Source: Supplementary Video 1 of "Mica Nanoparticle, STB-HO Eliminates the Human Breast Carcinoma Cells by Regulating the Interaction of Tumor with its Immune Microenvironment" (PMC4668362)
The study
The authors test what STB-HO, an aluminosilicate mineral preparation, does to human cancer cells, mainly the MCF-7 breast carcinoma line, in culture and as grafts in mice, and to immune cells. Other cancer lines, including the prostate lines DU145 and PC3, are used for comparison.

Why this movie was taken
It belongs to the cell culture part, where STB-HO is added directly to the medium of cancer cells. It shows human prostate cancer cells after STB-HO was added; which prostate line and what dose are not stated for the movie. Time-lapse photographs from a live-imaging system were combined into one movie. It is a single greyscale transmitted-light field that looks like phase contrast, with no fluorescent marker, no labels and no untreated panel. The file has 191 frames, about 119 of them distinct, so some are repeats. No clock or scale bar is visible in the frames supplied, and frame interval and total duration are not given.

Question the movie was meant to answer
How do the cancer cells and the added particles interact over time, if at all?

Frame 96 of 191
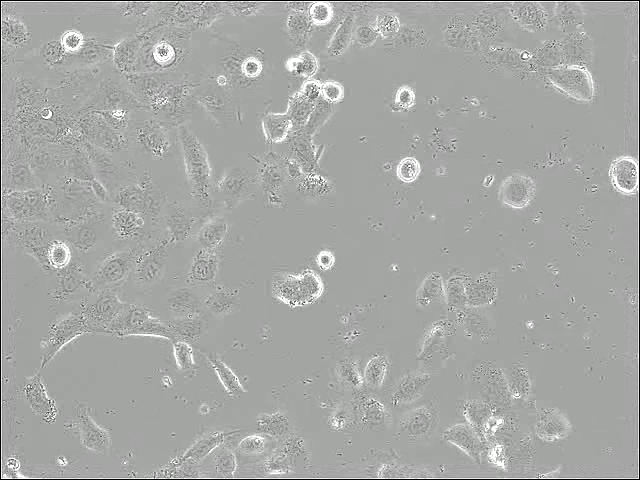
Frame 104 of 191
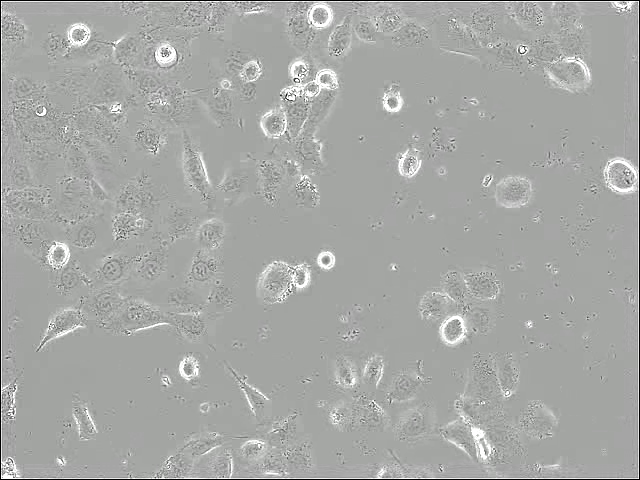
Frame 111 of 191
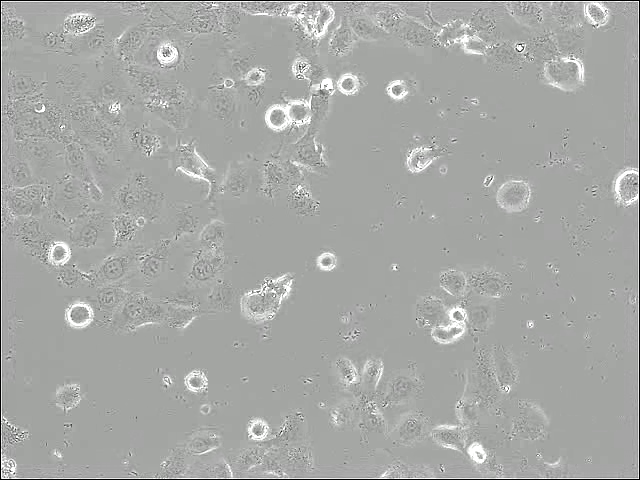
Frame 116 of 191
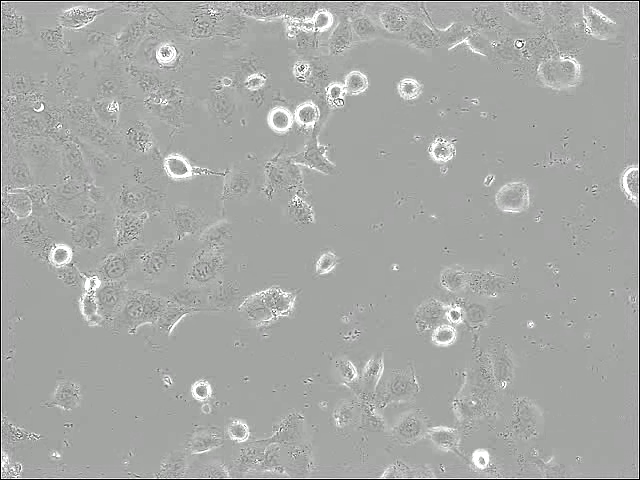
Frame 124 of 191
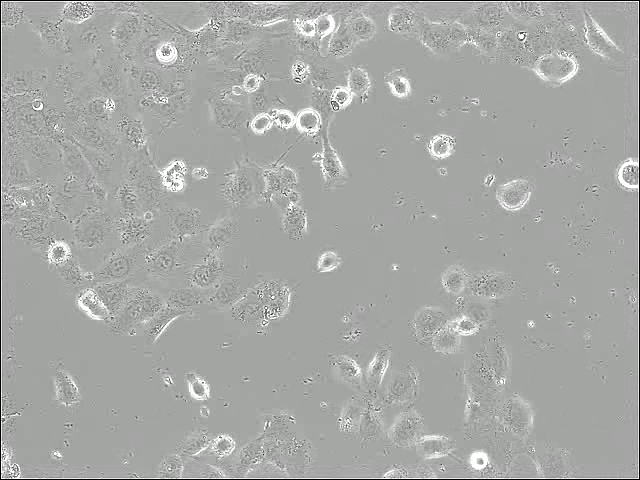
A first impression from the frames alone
A long-rounded, near-stationary cell reaches out to a mineral patch, covers it and gathers it. Seen: the cell stays round and almost fixed for about 100 frames. It then sends a process to a speck patch, spreads over it, and rounds up where the patch lay with dark beads on its rim, while most of the specks are gone from the dish. A second patch with no cell contact stays put over the same interval. Inference: a non-professional phagocyte (a carcinoma cell) makes a phagocyte-like reach-cover-gather movement. Chance protrusion followed by sticky adhesion is the main alternative, and one event cannot show that the cell sensed the mineral.

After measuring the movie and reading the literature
Prostate cancer cell sweeps up mineral specks
One prostate cancer cell that had sat round and nearly still for about half the film put out short processes, moved onto a patch of mineral specks about one cell-width away and left the site bare with dark beads riding on its edge, as crawling cells are known to do with loose particles; nothing shows that it sensed the patch or took the specks inside.

The event is real, in one cell of one movie. A round DU145 cell in open dish moves less than 8 px net over the first half of the film (perhaps 10 h at the stated 15 min interval). It then puts out short processes, shifts about 38 px, sits on a patch of mineral specks and rounds up with dark beads on its rim. Once it has gone, the patch site is empty at every threshold tried, while an untouched second patch is unchanged. Beads at its edge rise from 1-13 to 21-41 dark pixels and travel with it; two other isolated round cells that met no patch show no such rise. So the specks were carried off, not hidden under the cell or lost to compression.

Several details weaken the first reading. The cell already bore dark beads in the first frames. Its first process went up, not toward the patch, and a single speck on its other side vanished at the same moment. Only the second process entered the patch, and a speck beside the route was left for good. The cell then kept crawling. Over the whole strip it crossed, 8 of 12 discrete specks were gone by the end against 15 of 52 in untouched dish; the difference holds over eight settings, though specks are clustered and compression erases some. This looks like a cell that resumed crawling and swept up most of what it met.

Was it aimed? The tests that would decide this, many cells and inert beads, cannot be run here. A same-length move in a random direction would meet as many specks 5.6% of the time; rotating the path gives 9%. For one cell chosen because it hit, that is not evidence of sensing. A round neighbour lingered near a speck pair without taking it. Whether the beads are inside the cell or stuck to it cannot be read from transmitted light.

The paper presents this film as phagocytosis of STB-HO by prostate cancer cells. Uptake is therefore its stated result; the sequence in this cell is not described or measured in the passages and figures I opened. Cells clearing settled particles as they crawl is known: bead-track assays have included DU145, and silica-bead substrates are cleared by phagocytosis at the edge of spreading aggregates. What is left is one clean example with a mica preparation after a long rounded spell: a new case of a known kind, of modest interest.

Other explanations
1. Directed sensing of the patch, about 0.1. For: only 5.6% of 72 directions for a move of that length would have met as many specks (19% at least half as many); 9% of 77 rotated or mirrored copies of the track to frame 151. Against: 1 cell, chosen because it hit; first process aimed elsewhere; a neighbouring speck missed; a round neighbour stayed 28-48 px from a speck pair at (433,102) through most of frames 84-131 and never took it.
2. Specks drift off or are lost to compression, about 0.05. Against: stable control patch, and beads rise on this cell only. Partly for: 10-15 of 39-55 untouched specks do fade.
3. Phagocytosis versus surface sticking: undecided by the movie. The authors call it phagocytosis; beads seen at the rim fit either.
4. Specks left under or behind the cell: excluded for the patch (site bare from frame 148).
5. Post-mitotic spreading: no division of this cell seen in the frames viewed. The neighbour near (515,195) divides at about frame 153 and a protrusion from there reaches the second patch at 188-191; what follows is past the end of the film.

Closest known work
Nearest: PMC5691206 (opened by passages): cell aggregates clear substrates of silica or polystyrene microparticles by phagocytosis at the moving edge, and it cites single cells that 'vacuum-clean' sedimented gold nanoparticles, leaving a particle-free trail. Same: cells clear settled particles as they move. Differs: cohesive sheets, uniform beads, fibronectin.
PMC2195451 (opened): phagokinetic tracks on latex beads; motile cells clear beads, DU145 and PC3 among the lines tested. Differs: end-point tracks, latex monolayer.
PMC8391740 (opened): phagocytosis-like uptake of inert particles by cancer cells, enhanced when detached. Differs: floating cells, flow cytometry.
PMC4668362 (source): uptake claimed for this movie, no single-cell sequence.
PMC4823064, PMC3765551 (opened with uptake keywords): other STB-HO studies, no cell-uptake passage found.
Left as new: only one time-resolved example with a mica preparation, in a cell that had been round for a long time.

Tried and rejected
Repeated or blended frames: only the 78 clear changes used. Stage drift: 1-4 px, too small. Compression loss: real for scattered specks, rejected as cause for the patch by the control patch at four thresholds and the ring control. Ring control on two embedded round cells: uninformative. Speck loss under other cells, 15 of 45: not usable, cell texture mimics specks. Aimed reaching by the round neighbour: not seen. Beads inside or on the surface: could not be decided.

